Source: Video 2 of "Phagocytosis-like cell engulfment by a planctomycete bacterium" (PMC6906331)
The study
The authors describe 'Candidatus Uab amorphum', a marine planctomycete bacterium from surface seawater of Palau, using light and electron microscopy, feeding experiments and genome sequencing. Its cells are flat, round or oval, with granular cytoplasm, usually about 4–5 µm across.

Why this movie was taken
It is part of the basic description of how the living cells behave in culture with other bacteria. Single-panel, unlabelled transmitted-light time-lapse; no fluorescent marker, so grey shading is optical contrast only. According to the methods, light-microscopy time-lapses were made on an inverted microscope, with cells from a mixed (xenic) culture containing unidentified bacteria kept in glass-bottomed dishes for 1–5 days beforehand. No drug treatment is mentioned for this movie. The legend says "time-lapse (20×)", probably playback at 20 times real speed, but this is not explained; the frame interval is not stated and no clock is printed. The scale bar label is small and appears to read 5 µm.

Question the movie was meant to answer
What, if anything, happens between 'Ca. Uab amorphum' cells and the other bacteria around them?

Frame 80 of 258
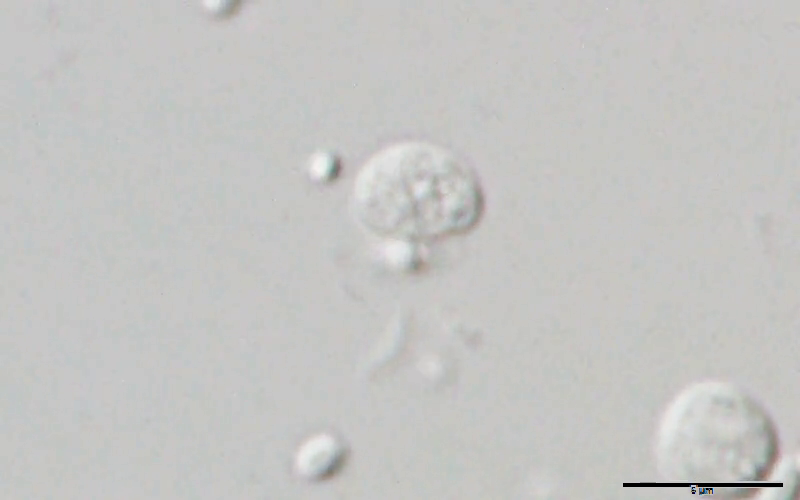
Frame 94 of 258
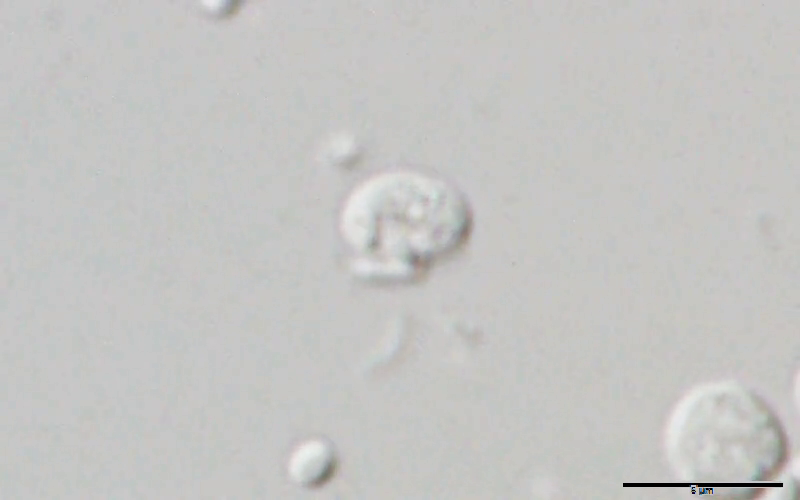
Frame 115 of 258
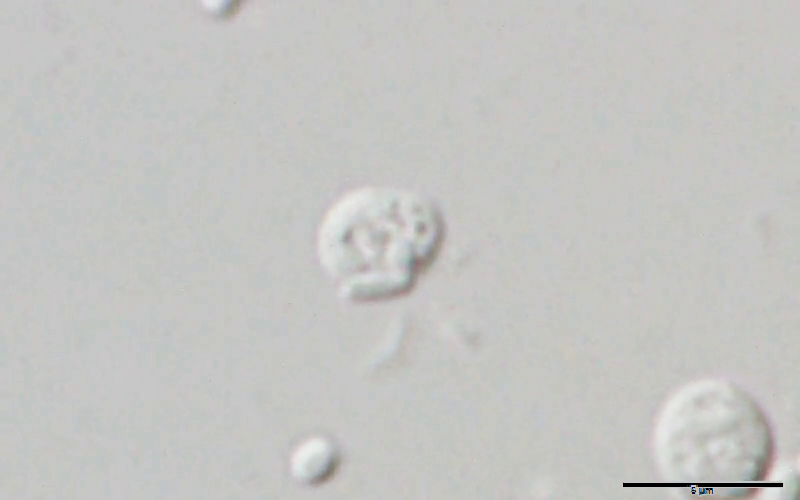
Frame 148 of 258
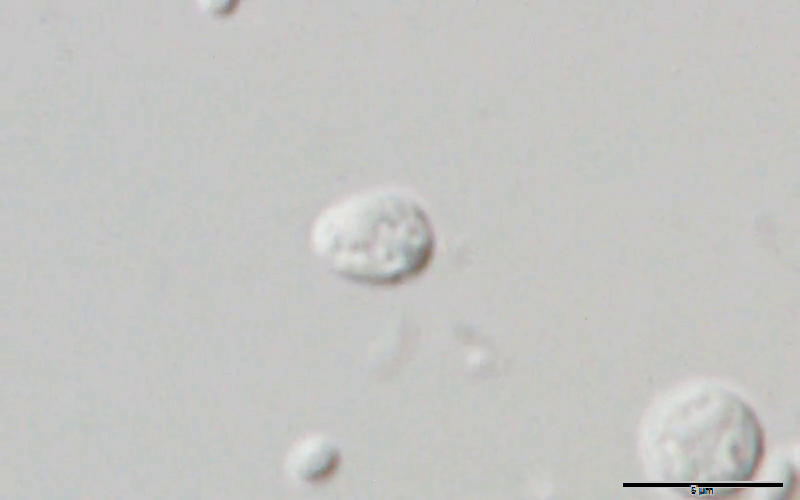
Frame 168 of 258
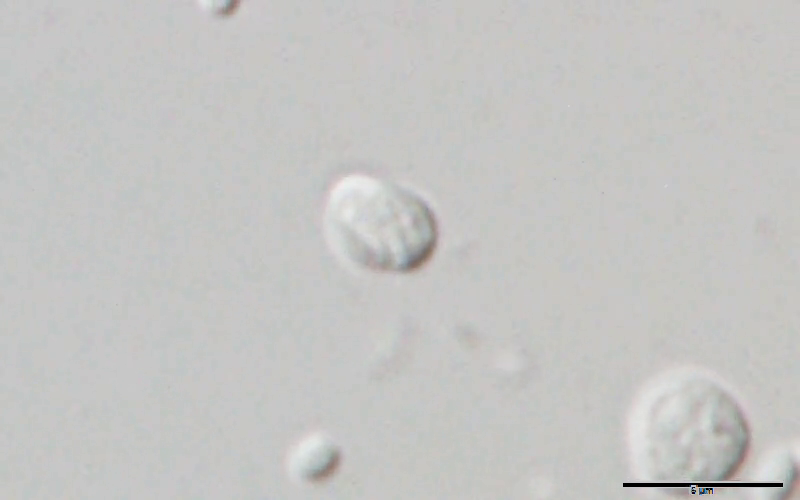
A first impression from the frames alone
Two touching bacteria have different fates: the rod is taken, its stationary partner is covered for over 100 frames and left in place. Seen: both partners meet the same margin at about the same time. The rod disappears into the cell, while a compact body reappears at the partner's original position at 200-242. Inference: contact and covering are not sufficient for uptake. Strong attachment to the glass, shape, surface chemistry or being occupied with the first prey could decide the outcome. This could be a mechanical limit, since the cell may only enclose what it can lift.

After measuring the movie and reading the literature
Engulfing bacterium leaves most stuck bodies behind
In one filmed event a bacterium that swallows other bacteria takes in a wagging rod but leaves the small glass-stuck body it was tethered to, and in a second movie 20 of 24 isolated stuck objects reached by such cells were still in place at the end; why they are left is untested.

What decides the outcome was not tested: no movie offers the same prey loose and glued. What follows is what was seen.

Ca. Uab amorphum is a crawling bacterium that engulfs other bacteria. The first reader saw it take one of two touching bacteria and leave the other. In this one event the pixels bear that out, with two corrections. First, the pair is a rod swinging around a small immobile body on the glass, as if tethered by one end. Second, the body is not hidden for over 100 frames. Its dark edge can be followed at the cell rim until about frame 142 and is obscured for about 55 frames. It re-emerges joined to the cell, which is drawn out to a point on it until about frame 240. Allowing for nearby landmarks it lies within about 0.1 µm of its starting place. It looks fainter afterwards; focus explains part of that, but loss of material is possible.

Does it repeat? I chose still sites in Movie 1 from its first 19 frames only. Of 24 isolated sites flagged as reached by a cell, 20 were present at the end; with clusters it was 68 of 75. My earlier hand-picked list gave 22 of 22 and was biased to survivors. The contact mask is generous, so many contacts may be grazes. Clearer cases exist: one body was overrun twice and pressed once more, and on all three visits the departing cell was drawn out to a tip on it.

Evidence against a simple rule: a still rod and a faint object disappeared when cells covered them. The closest copy of the main event, a swinging rod on a fixed body, kept its body but the rod probably swam free. The pairing of fates is therefore seen once.

So contact, and even covering, is often not enough for removal in this culture. Firm attachment is a reasonable reading of the stretched, releasing cells. But the bodies may be another species, poor food remaining after days with the predator, or debris.

The source paper does not mention this; its text, Figs 1 and 3 and Supplementary Fig. 7 show uptake, and its only reported failure is a yeast. The nearest paper says this organism seemed to engulf every bacterium it met on the surface; Movie 1 narrows that. For macrophages, pulling alone does not lift surface-bound bacteria, and clearance varies with strain. I call this a new case of a known kind.

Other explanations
1. The left body is not prey but debris, a ghost or an adhesive spot, about 40% in the main movie. For: low contrast, thread beside it, other debris on the glass. Against: bacterium-sized, and plump attached cocci in Movie 1 are also left.
2. Prey type or surface chemistry decides, about 35% as main cause. For: at least three prey genera in the xenic culture (Supplementary Table 1); bodies left after 1-5 days with the predator may be an unpalatable remainder; the vanished rod was also still. Against: no direct evidence; Staphylococcus cocci can be eaten, so round shape alone is no bar.
3. The cell was occupied by the first prey, about 10%. Against: in Movie 1 bodies are left with no second prey visibly being taken.
4. Expelled waste, or the body eaten and replaced, about 4%. Against: same site within about 0.1 µm, edge visible at the rim for much of the contact, match 0.92. For: fainter afterwards.
5. Focus, compression or splice artefact, about 2%. Against: static landmarks continue and no cut shows in the frame-difference trace.

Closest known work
Nearest: PMC11481906 (Ca. Uabimicrobium helgolandensis, opened). It studies the same organism and states that UA 'seemed to engulf every bacterium encountered on the surface' while amoebae 'frequently let some bacteria escape'. What is left as new: in this xenic culture most still objects reached by cells stay (20 of 24 isolated sites in Movie 1). Prey differs (theirs A. macleodii), and some of these objects may not be bacteria, so this narrows rather than refutes their statement.
PMC3791455 (macrophages and surface-bound E. coli, opened): filopodial pulling alone does not lift bound bacteria; a lamellipodium must pass beneath. Same principle, different (eukaryotic) cell.
PMC3716708 (macrophages and glass-adhering staphylococci, opened): clearance depends strongly on strain and surface energies; supports the surface-chemistry rival.
PMC3022777 (Dictyostelium and budded yeast, opened): two-lobed particles are severed and one lobe taken, or released whole. Similar outcome, different organism, no glass anchoring.

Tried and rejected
First enlarged crop clipped the body; repeated in a check. My first Movie 1 list (22 of 22 scorable bodies left) was picked by eye from a median image that favours survivors; I replaced it with sites chosen from frames 1-19 only, which lowered survival to 20 of 24 isolated and 68 of 75 overall. The cell mask is generous: it sometimes flags displaced bodies as cells and marks 75 of 76 sites as reached, so the denominators are upper limits and many contacts may be grazes; presence was scored as the best match near the end (at least 0.75 and 0.1 above blank glass). Sites in clusters are not independent. Of the 7 missing, 3 belong to one pushed debris patch and 1 is in a crowded cluster with cells on it. I first read the (693,108) event as a full repeat with the rod eaten; wider crops show a rod-shaped object free at 445. The body at (150,135) was covered at the end and unscored in a check. Searches for attached-prey grazing by protists gave nothing closer.

